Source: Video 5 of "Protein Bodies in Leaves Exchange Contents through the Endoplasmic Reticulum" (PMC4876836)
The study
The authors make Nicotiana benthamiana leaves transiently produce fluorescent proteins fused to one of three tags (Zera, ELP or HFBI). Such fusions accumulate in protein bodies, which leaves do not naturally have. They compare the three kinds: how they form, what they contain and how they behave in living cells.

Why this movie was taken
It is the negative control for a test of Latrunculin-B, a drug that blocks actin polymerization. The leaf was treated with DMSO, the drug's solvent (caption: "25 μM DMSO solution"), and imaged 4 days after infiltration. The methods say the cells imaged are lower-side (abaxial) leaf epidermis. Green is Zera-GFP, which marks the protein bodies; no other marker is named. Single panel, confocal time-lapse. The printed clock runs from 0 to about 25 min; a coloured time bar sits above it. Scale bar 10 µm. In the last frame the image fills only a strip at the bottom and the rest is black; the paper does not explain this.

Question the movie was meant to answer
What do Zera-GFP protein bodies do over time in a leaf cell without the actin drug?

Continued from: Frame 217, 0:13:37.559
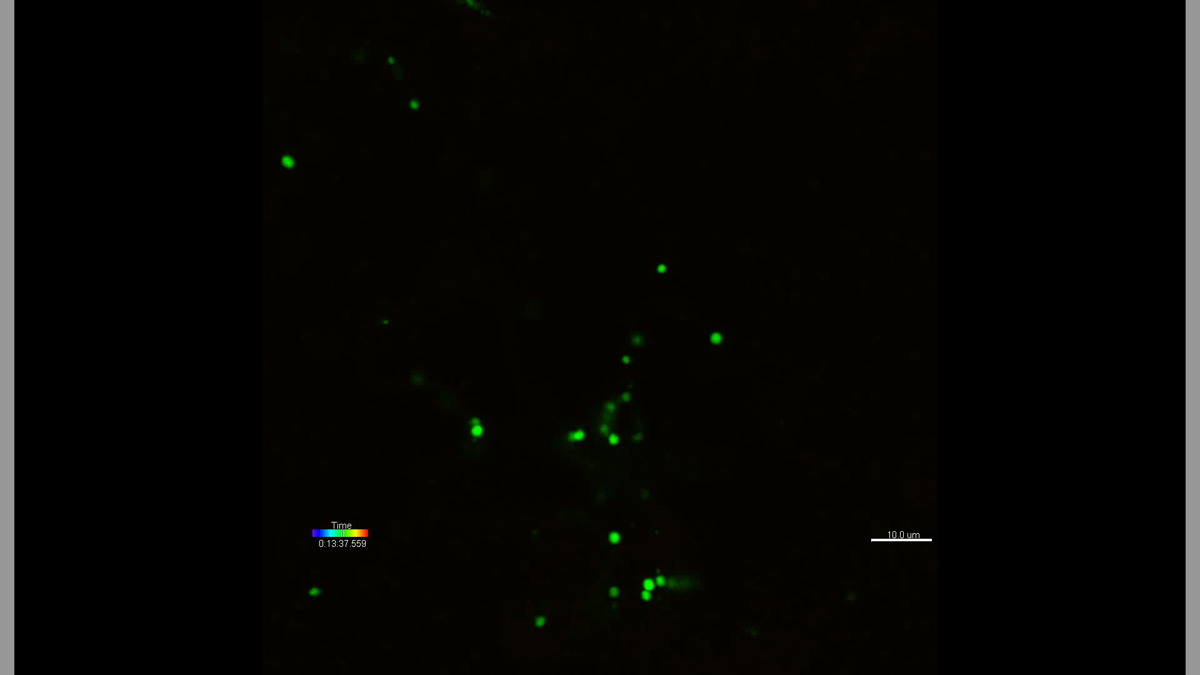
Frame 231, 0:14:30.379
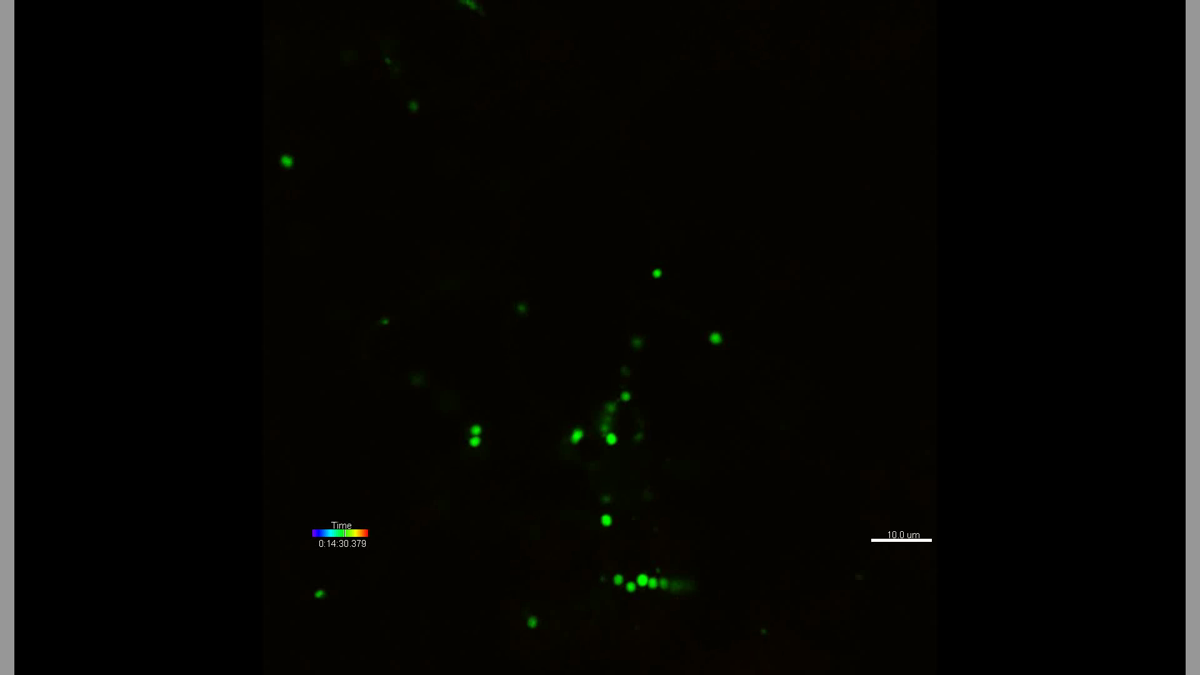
The moving patch of cytoplasm near the bottom now sorts its protein bodies into single file, probably along one ER tubule or cytoplasmic strand. The lower body of the touching two, probably the one that had stayed behind, pulls away between about 13:44 and 14:02, moving nearly 3 µm (about 0.16 µm/s) in the same direction as the bodies that left before it, so it too was held only temporarily. The bright newcomer and its smaller follower creep after it. By 14:30 five distinct bodies line up over about 8 µm. Another has sharpened out of the faint tail, suggesting that the tail includes out-of-focus bodies rather than only Zera-GFP in ER.

The body that had turned upward pauses, then advances nearly 2 µm, mostly between 14:02 and 14:09, again in stop-and-go fashion. The two-lobed body resolves into a clear pair as its upper member brightens and both shift about 2 µm together, confirming two neighbours rather than division. Many other bodies barely move.

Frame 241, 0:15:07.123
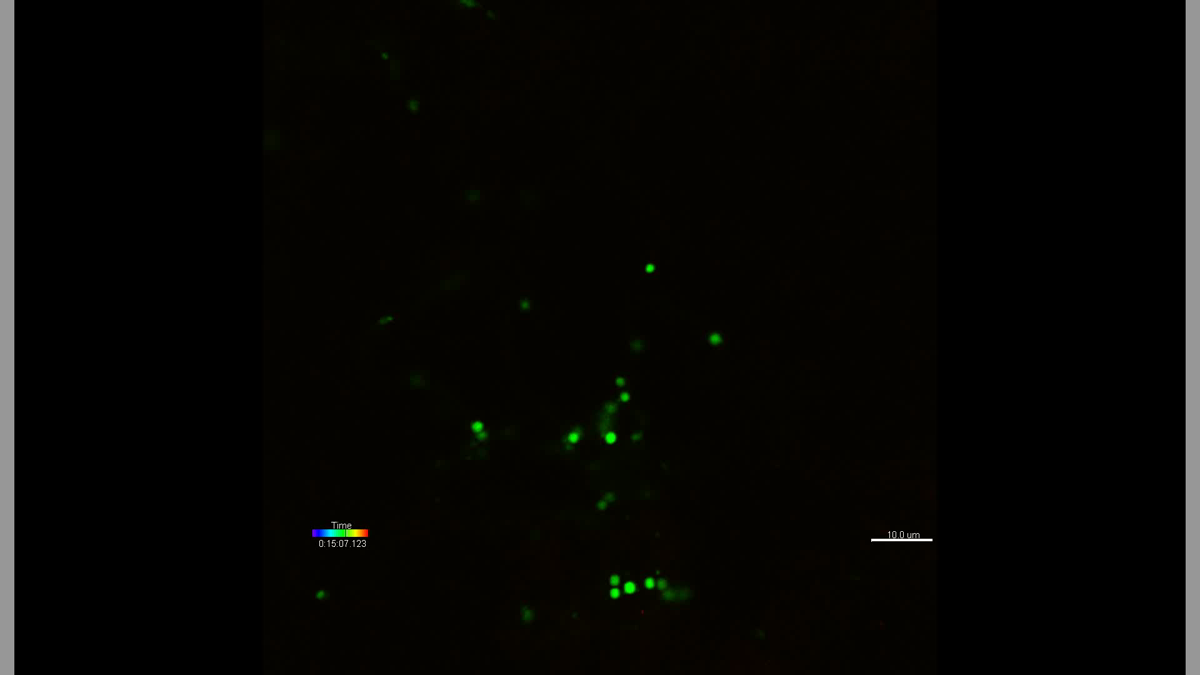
The moving patch of cytoplasm near the bottom now bunches its protein bodies instead of keeping them in single file. The front body barely advances (under 1 µm), while the next creeps about 3 µm until the two sit almost stacked. The bright body follows at a steady 0.06 µm/s or so, and its smaller follower lags, opening a gap of about 3 µm. The front body is probably held by a tether or at a junction in the ER or actin network, so the moving bodies collect behind it without merging.

Above them, the bright body that had turned upward rests until about 14:48, then moves nearly 3 µm to a dim neighbour while fading, probably leaving the focal plane. A third body appears beside the left-hand pair at 15:00. By 15:05 it is gone from there and a blurred body lies about 3 µm further on toward the central group, drifting the same way at 15:07. It is probably the same body, moved at 0.6 µm/s or more as it left focus, since assembly and loss within seconds are implausible. The right-hand isolated body stays put, so forces remain local.

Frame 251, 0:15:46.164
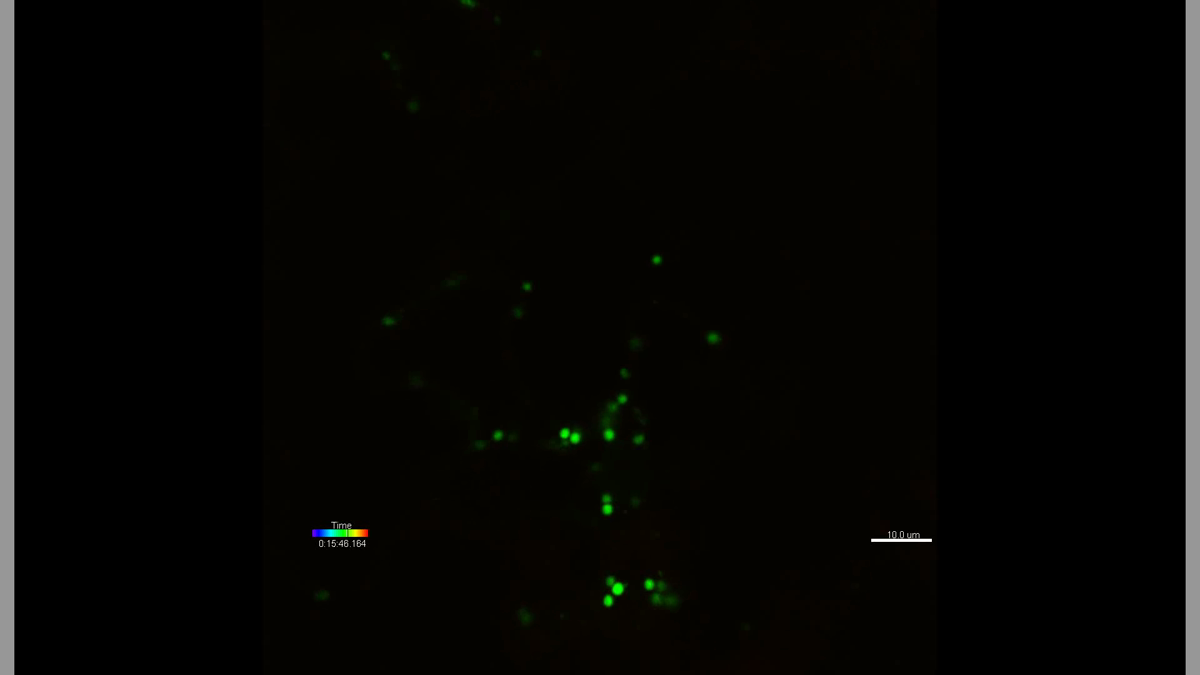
The moving patch of cytoplasm near the bottom still packs protein bodies against the held front pair. The large bright body rests until about 15:25, then moves nearly 2 µm to wedge beside them, while the two front bodies spread from about 2 to 3 µm apart. Its smaller follower stays put, so the gap behind grows to about 5 µm. The pulling is therefore selective even along one queue, and crowding probably displaces bodies without fusing them. Part of the blurred tail resolves into another body.

The left-hand pair breaks apart abruptly: the lower member runs about 2 µm toward the central group between 15:14 and 15:19 (near 0.5 µm/s), then stops just short of the blurred body that passed before it. Its heading, start and stop fit a brief myosin pull along a strand already in use, though actin is not tested here. Its partner stays behind, then leaves focus. To its right, one bright body resolves into two touching bodies, probably as overlap opens. Below these, another touching pair pivots and sharpens together, still unmerged.

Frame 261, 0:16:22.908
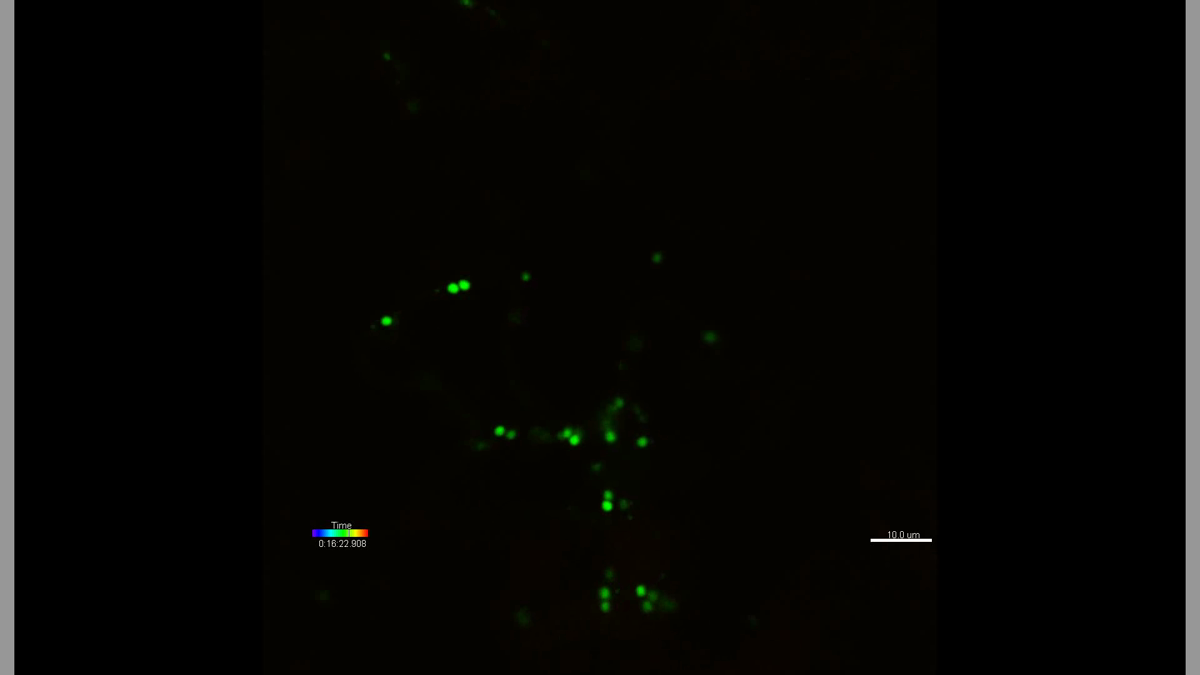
The moving patch of cytoplasm near the bottom loosens its jam and pulls the queue forward again. The large bright body creeps about 2 µm in the queue's direction and squeezes between the two front bodies, which spread from about 3 to 5 µm apart; the upper one fades. Crowding probably pushes them aside, since all three stay distinct. The lagging follower rests until about 16:04, then shifts just over 1 µm the same way, as does a body behind it. Its hold was therefore temporary too, perhaps released when the ER or strand beneath them moved.

Toward the upper left, a blurred streak resolves into two bright, touching bodies, one clear by 16:11 and the second by 16:16. They probably entered focus, which makes stretched ER a less likely source for that streak. Two isolated bodies on the right dim almost in place as the left-hand ones brighten, so slight tissue tilt could contribute. The central pairs barely shift and remain unfused.

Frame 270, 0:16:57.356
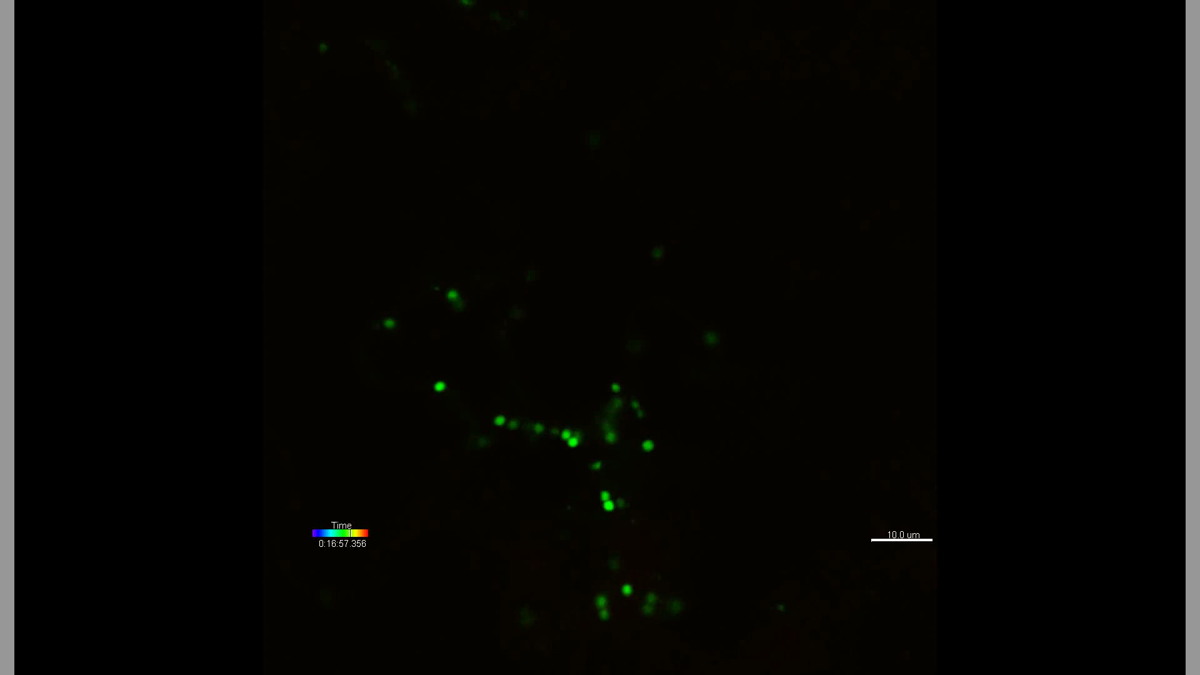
The moving patch of cytoplasm near the bottom keeps drawing its queue forward, now mainly by moving the lagging follower. That body creeps steadily about 2 µm (roughly 0.06 µm/s), closing its gap to the wedged body from about 6 to 4.5 µm, while the bodies behind it barely move. Ahead, the wedged body and its lower neighbour shift about 1.5 µm together while the faint upper one drifts the opposite way, stretching the outer two from about 5 to 8 µm apart. They no longer touch, so crowding alone explains this poorly; probably the ER or strands there are pulled along diverging paths.

Between the left-hand bodies and the central group, a blurred stretch sharpens into separate beads, making a string of about six bodies over 12 µm. It lies close to the route one body ran between 10:31 and 11:08, so the same cytoplasmic strand probably now holds parked bodies. This again favours packaged Zera-GFP over continuous fluorescent ER. A faint body on the left sharpens in place between 16:45 and 16:52, so it entered focus. The upper-left pair pivots within 7 s and dims, without evident fusion.

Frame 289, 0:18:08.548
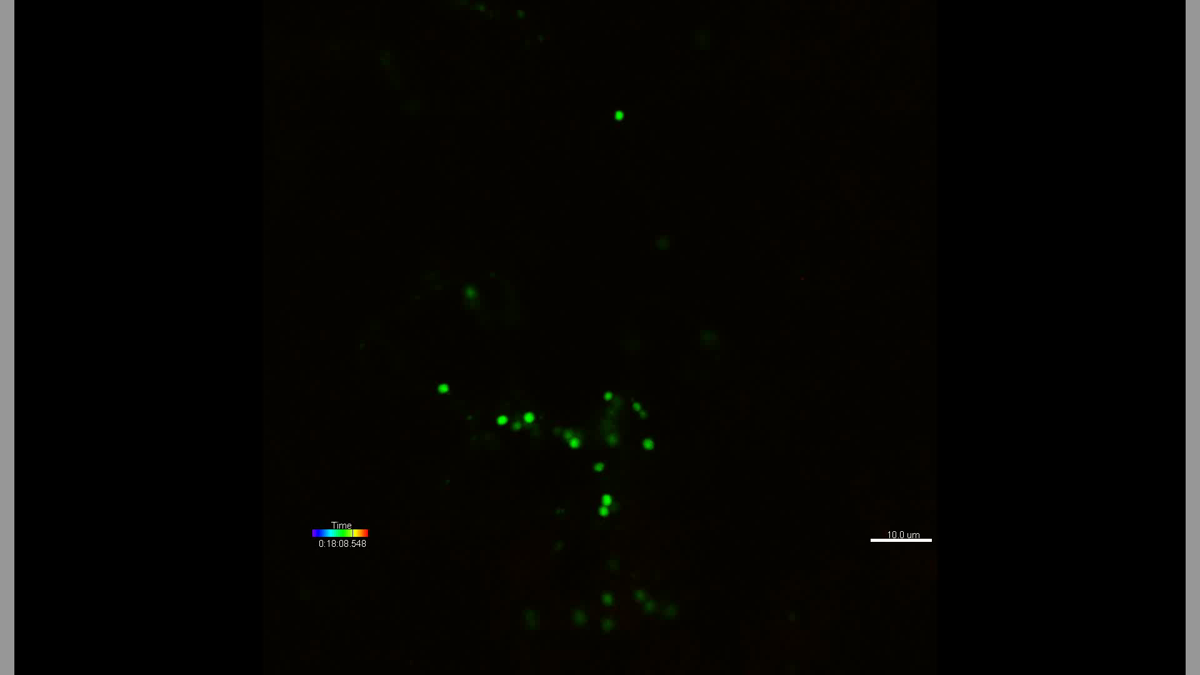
The cytoplasm now moves its protein bodies at very different speeds at once. An isolated, slightly blurred body in the upper part creeps about 7 µm until 17:34, then covers about 16 µm in one direction by 17:50, near 1 µm/s. It goes about 2.5 µm further and is at rest, badly blurred, by about 17:55. Such sustained, directed travel with an abrupt start and stop fits myosin-driven pulling or flow far better than diffusion. Just behind its starting point a second body sharpens between 18:02 and 18:06 and waits there, bright, at 18:08.

The patch near the bottom still passes motion along its queue in turns. The lagging follower runs nearly 3 µm in the first 11 s (about 0.2 µm/s), coming close to the wedged body, then nearly stops. The wedged body leaves in the same general direction only after about 17:45. A shared path with intermittent pulling or release of a tether explains this better than a steady current.

In the string, one bead brightens as it creeps about 2 µm toward two neighbours, forming a trio and widening the gap behind it to about 7 µm. The touching pair below pivots in place, still two lobes. At upper left, a newcomer brightens by 17:45 and fades as the resident body sharpens; both changes are too quick to be assembly or breakdown.

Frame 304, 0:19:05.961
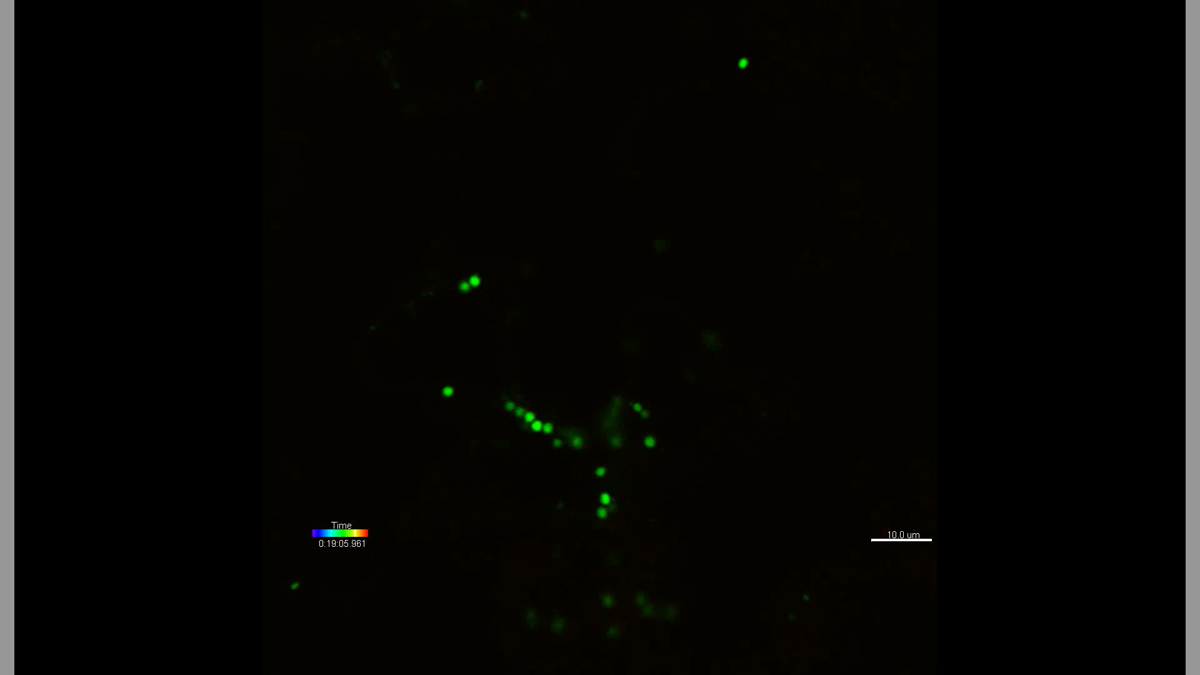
The cytoplasm carries a second protein body along almost the same route, on the longest and fastest run so far, while most others stay nearly in place. The body that had been waiting leaves within seconds of 18:08 and covers about 17 µm by about 18:28, near 0.9 µm/s on average and about 1.5 µm/s at its quickest, within about 2 µm of the line its predecessor took roughly 35 s earlier. It then goes another 5 µm or so at half the average speed, past the predecessor's resting place, and rests from about 18:43. It dims and brightens on the way, probably crossing the focal plane. Two bodies using one route at similar speed point to a shared cytoplasmic strand with aligned actin. Their pace matches average Golgi speeds in tobacco leaf epidermis (PMC8514473), so drag or tethering does not limit protein bodies to the slow speeds seen earlier.

In the crowded string, the two bright bodies first draw together, then bodies gather into a close file, five beads over about 7 µm by 19:05. Some probably entered focus; a shared ER tubule or strand could align them, and each remains distinct. A body to their right drifts about 5 µm toward them by 18:31, then blurs. At upper left, a blurred body sharpens into a touching pair, more likely by entering focus than by division.

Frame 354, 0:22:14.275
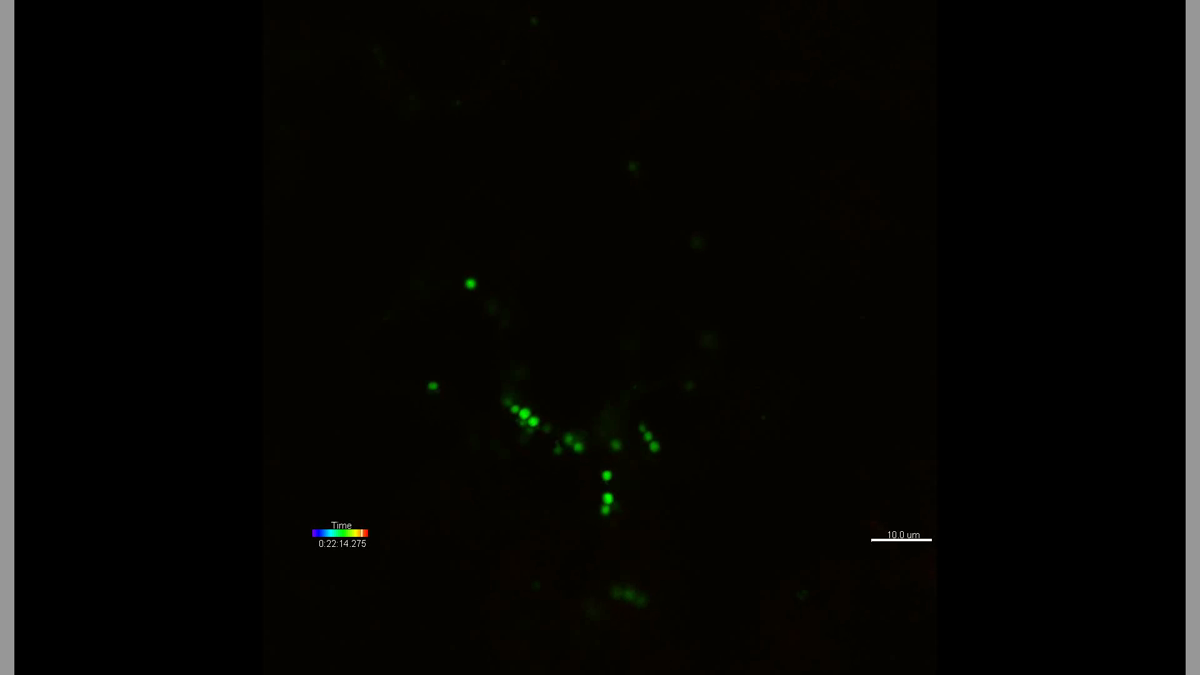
The cytoplasm still restarts its fastest passenger while most other protein bodies only shuffle over short distances. After resting for almost 50 s, the body that ran earlier sets off again at about 19:31 and covers nearly 10 µm by 19:54 (about 0.4 µm/s), fading until it is lost. A run, a pause and another run in one body suggest that pulling is engaged and released repeatedly. The upper-left touching pair stays together, turning slightly, until 20:40, then separates to about 4 µm by 21:09 as one member blurs, another reversible contact.

In the string, the bead at one end folds back against its neighbours between 19:43 and 20:00, turning a straight file into a compact group, all still distinct. A blur beside the nearby pair sharpens in place into a third body by 20:06, so it entered focus. To the right, two small bodies close on a nearly stationary brighter one, from about 5 to 2 µm by 21:44, forming a file that stays unfused.

After 21:09, three blurred bodies near the bottom drift about 4 µm together (0.06 µm/s), suggesting a common carrier. The central vertical trio barely shifts, so forces remain local. Several other bottom bodies fade, probably leaving focus rather than breaking down.

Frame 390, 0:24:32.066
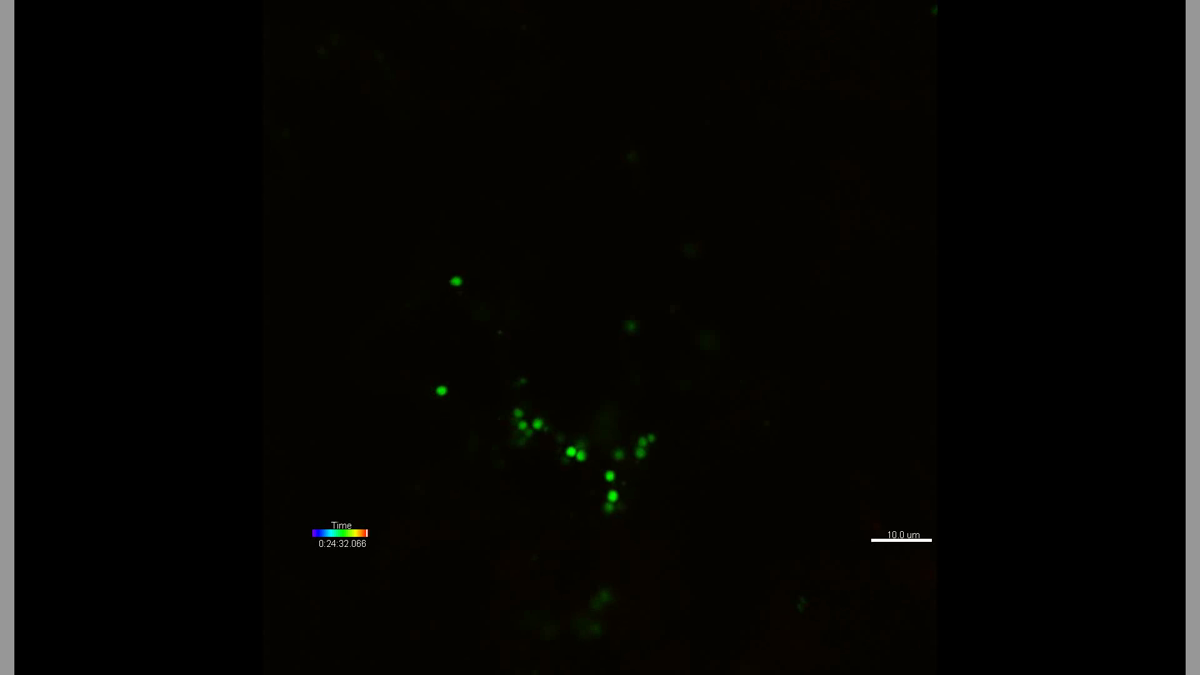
The cytoplasm now mostly reorients and loosens groups of protein bodies; no long run is visible. The right-hand file of three bends, its middle member bulging outward by 23:00, then straightens along the opposite diagonal by 23:46. Its ends shift only 2–3 µm and all three bodies stay distinct. Their connection is therefore flexible, perhaps a bending ER tubule or loose adhesion, while the neighbouring vertical trio barely moves.

In the string, one end bead parts slightly from its partner after 23:23. A body that appears above at 23:00 stays for over a minute, then fades. In the small group alongside, the third member is only a faint lobe beside the other two from 23:46, as expected if it slips out of focus rather than fusing.

The upper isolated body brightens almost in place between about 22:37 and 22:53, stays bright until about 23:16, and has faded by 24:09, as expected from movement in depth. The upper-left body creeps about 2.5 µm. Slow transport thus persists near the end of this drug-free control, but shows no actin dependence by itself.

